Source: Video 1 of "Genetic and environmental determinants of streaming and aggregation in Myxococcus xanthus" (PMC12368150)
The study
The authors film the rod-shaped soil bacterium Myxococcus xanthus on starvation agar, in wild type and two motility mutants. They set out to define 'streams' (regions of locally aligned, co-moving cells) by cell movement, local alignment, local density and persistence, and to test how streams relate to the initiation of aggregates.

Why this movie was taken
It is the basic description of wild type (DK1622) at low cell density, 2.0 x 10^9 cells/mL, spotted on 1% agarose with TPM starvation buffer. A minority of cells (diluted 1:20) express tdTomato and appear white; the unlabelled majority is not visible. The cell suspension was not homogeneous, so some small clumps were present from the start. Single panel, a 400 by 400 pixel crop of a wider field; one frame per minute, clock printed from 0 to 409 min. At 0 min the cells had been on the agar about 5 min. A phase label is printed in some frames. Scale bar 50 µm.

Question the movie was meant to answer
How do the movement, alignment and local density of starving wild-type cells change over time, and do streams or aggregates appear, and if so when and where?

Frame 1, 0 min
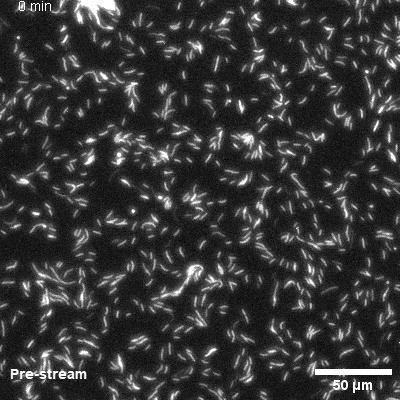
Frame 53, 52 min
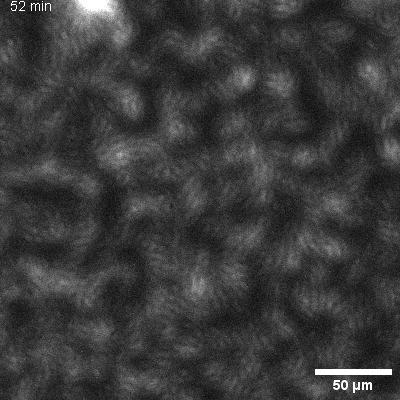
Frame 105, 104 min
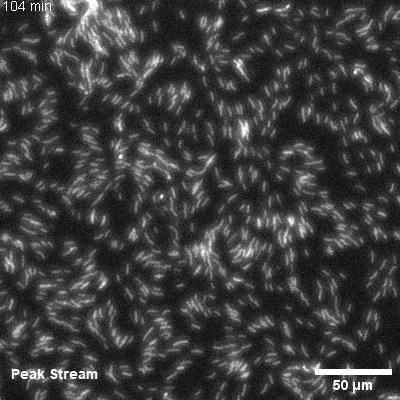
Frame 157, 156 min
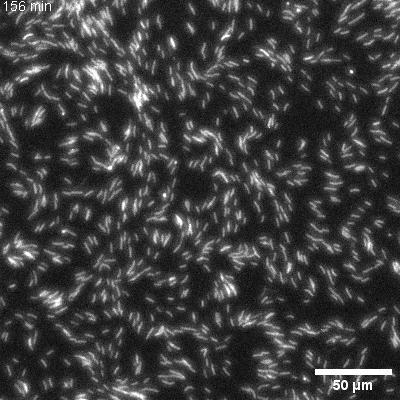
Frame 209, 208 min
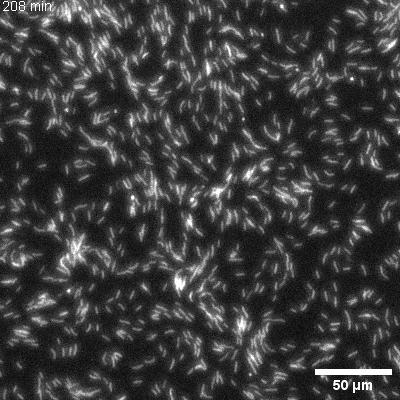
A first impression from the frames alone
A convergence node recurs at the site of the hooked plating clump through the stream peak. The notes say the hooked clump fades by about 35 min. The sheets show a dense, splayed convergence of rods within roughly 10-15 µm of the same spot at 70, 81, 93, 104 and 105 min, again nearby at 128 min, and possibly at 151 min. Soft bright patches sit near the same place at 46, 52 and 58 min, although defocus weakens that link. Rods gliding at about 3 µm/min could leave such a spot in minutes, so a node lasting tens of minutes suggests a fixed cause. Possibilities are matrix or slime left by the clump, unlabelled cells still packed there, or a pinned orientational defect. The site did not become the aggregate, so long early persistence of a node did not predict aggregation.

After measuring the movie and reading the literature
Long-lived radial cell pattern near an early clump
In one movie, gliding bacteria kept a star-like arrangement for nearly two hours about 7-21 µm from where a small clump had been, but two similar arrangements arose without a strong clump and most clumps left none, so a causal link to the clump is not shown.

Starving Myxococcus cells glide to and fro along their long axis. As streams appear, neighbours fall into parallel, liquid-crystal-like order, broken at defects. The first reader saw rods splaying from one spot near a hooked clump and proposed that the clump had left something behind.

Two things limit that idea at once. Between 15 and 62 min the movie is too defocused to follow the site, and the matrix and unlabelled cells that could carry a mark are not imaged.

The radial pattern is real. In 19 of 20 samples from 66 to 180 min, rods around (200,260) are as radial as the top 5% of the field; by 186 min this is gone. It is not a steady +1 node: the charge is +1 in 7-10 of 20 samples, depending on the point chosen, and mostly +1/2 otherwise. Heavy smoothing lowers its rank. Bright knots there last only 12-17 min, and a fair comparison puts local density at the 85th-94th percentile.

The link to the clump is weak. The centre is about 7 µm from the hook's head but 18-21 µm from the clump's densest point. I scored every site alike. Three sites in this movie hold radial order in at least half of 20 samples; two are 46 and 60 µm from any strong early peak, and none of the three is within 18 µm of one. None of six early peaks has such a node within 18 µm. Early density does not predict later radial order (p = 0.28). Cells at the node move freely over 8 min, though my tracks are too broken for longer residence.

Some measurements lean the other way. This node has more +1 samples than the two clump-free ones (7 against 2 and 2 of 20) or any listed elsewhere, density at its centre exceeds what early density predicts, and the high-density movie shows a weak early-density association.

A fixed cause is not needed. Field-wide orientation still correlates 0.52 with itself after 40 min, and long radial order recurs in 3 of 3 other movies. Reversing cells can come and go while the pattern stays. Trail-following as orientation memory is published but not tested here.

The paper already says defects occur without aggregation, and its crops are centred on the aggregate, so the node's failure to become one says little. Inflow at +1/2 defects is known. What remains is one measured, long-lived defect pair near a clump.

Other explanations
1. Clump seeds or pins the node through matrix, slime or packed unlabelled cells (about 10%). For: 7 µm from the hook head; most +1 samples of any node. Against: 18-21 µm from the clump's density peak, 0 of 6 early peaks with a node within 18 µm, no aster at 0-12 min, p = 0.28. The deciding test, phase contrast or matrix stain over many clumps, cannot be run here.

2. Leftover density spreading from the clump, without any mechanism (about 13%). For: early density predicts density at 64-106 min field-wide (r = 0.52); residual only 68th percentile at the hook head. Against: residual 96th percentile at the node, and it does not explain radial order.

3. Drift, focus, illumination or smoothing artefact (about 5%). Against: small drift, node seen in focused frames either side of the second refocus, density memory from 2 min falls to -0.03 to 0.20 by 150 min and later. For: heavy smoothing lowers the rank.

Unrelated short-lived nodes: fits the density peaks (12-17 min), not radial order (19 of 20).

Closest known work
Nearest opened: PMC11754464 (passages): +1/2 defects in thin M. xanthus layers draw net cell inflow and promote layers. Same defects; the passages read give no defect pair lasting nearly two hours and no plating clump. That duration and setting, in one site, is all that is left as new.
PMC12368150 (source, opened): same movie; defects without aggregation; node not measured.
PMC4550276 (passages): in simulations slime trails act as orientation memory for reversing cells; no defect node.
PMC4881031 (passages): trail and furrow following at a coverslip interface; different geometry.
Copenhagen 2021 and Thutupalli 2015: seen only as citations, not opened.

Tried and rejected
Drift and fixed illumination. A lasting density peak: 12-17 min only. Early density predicts radial order: no in main, A+S-, A-S+; weak in high density. Nodes near early peaks: 0 of 3 in main. Cell trapping: not seen over 8 min, but tracks are broken (259 of 5,946 reach 10 min), so longer residence is unmeasured and absolute reversal rates are unreliable. Reading order through 15-62 min defocus: unreliable. Calling the node a steady +1: withdrawn, +1 in 7-10 of 20 samples.

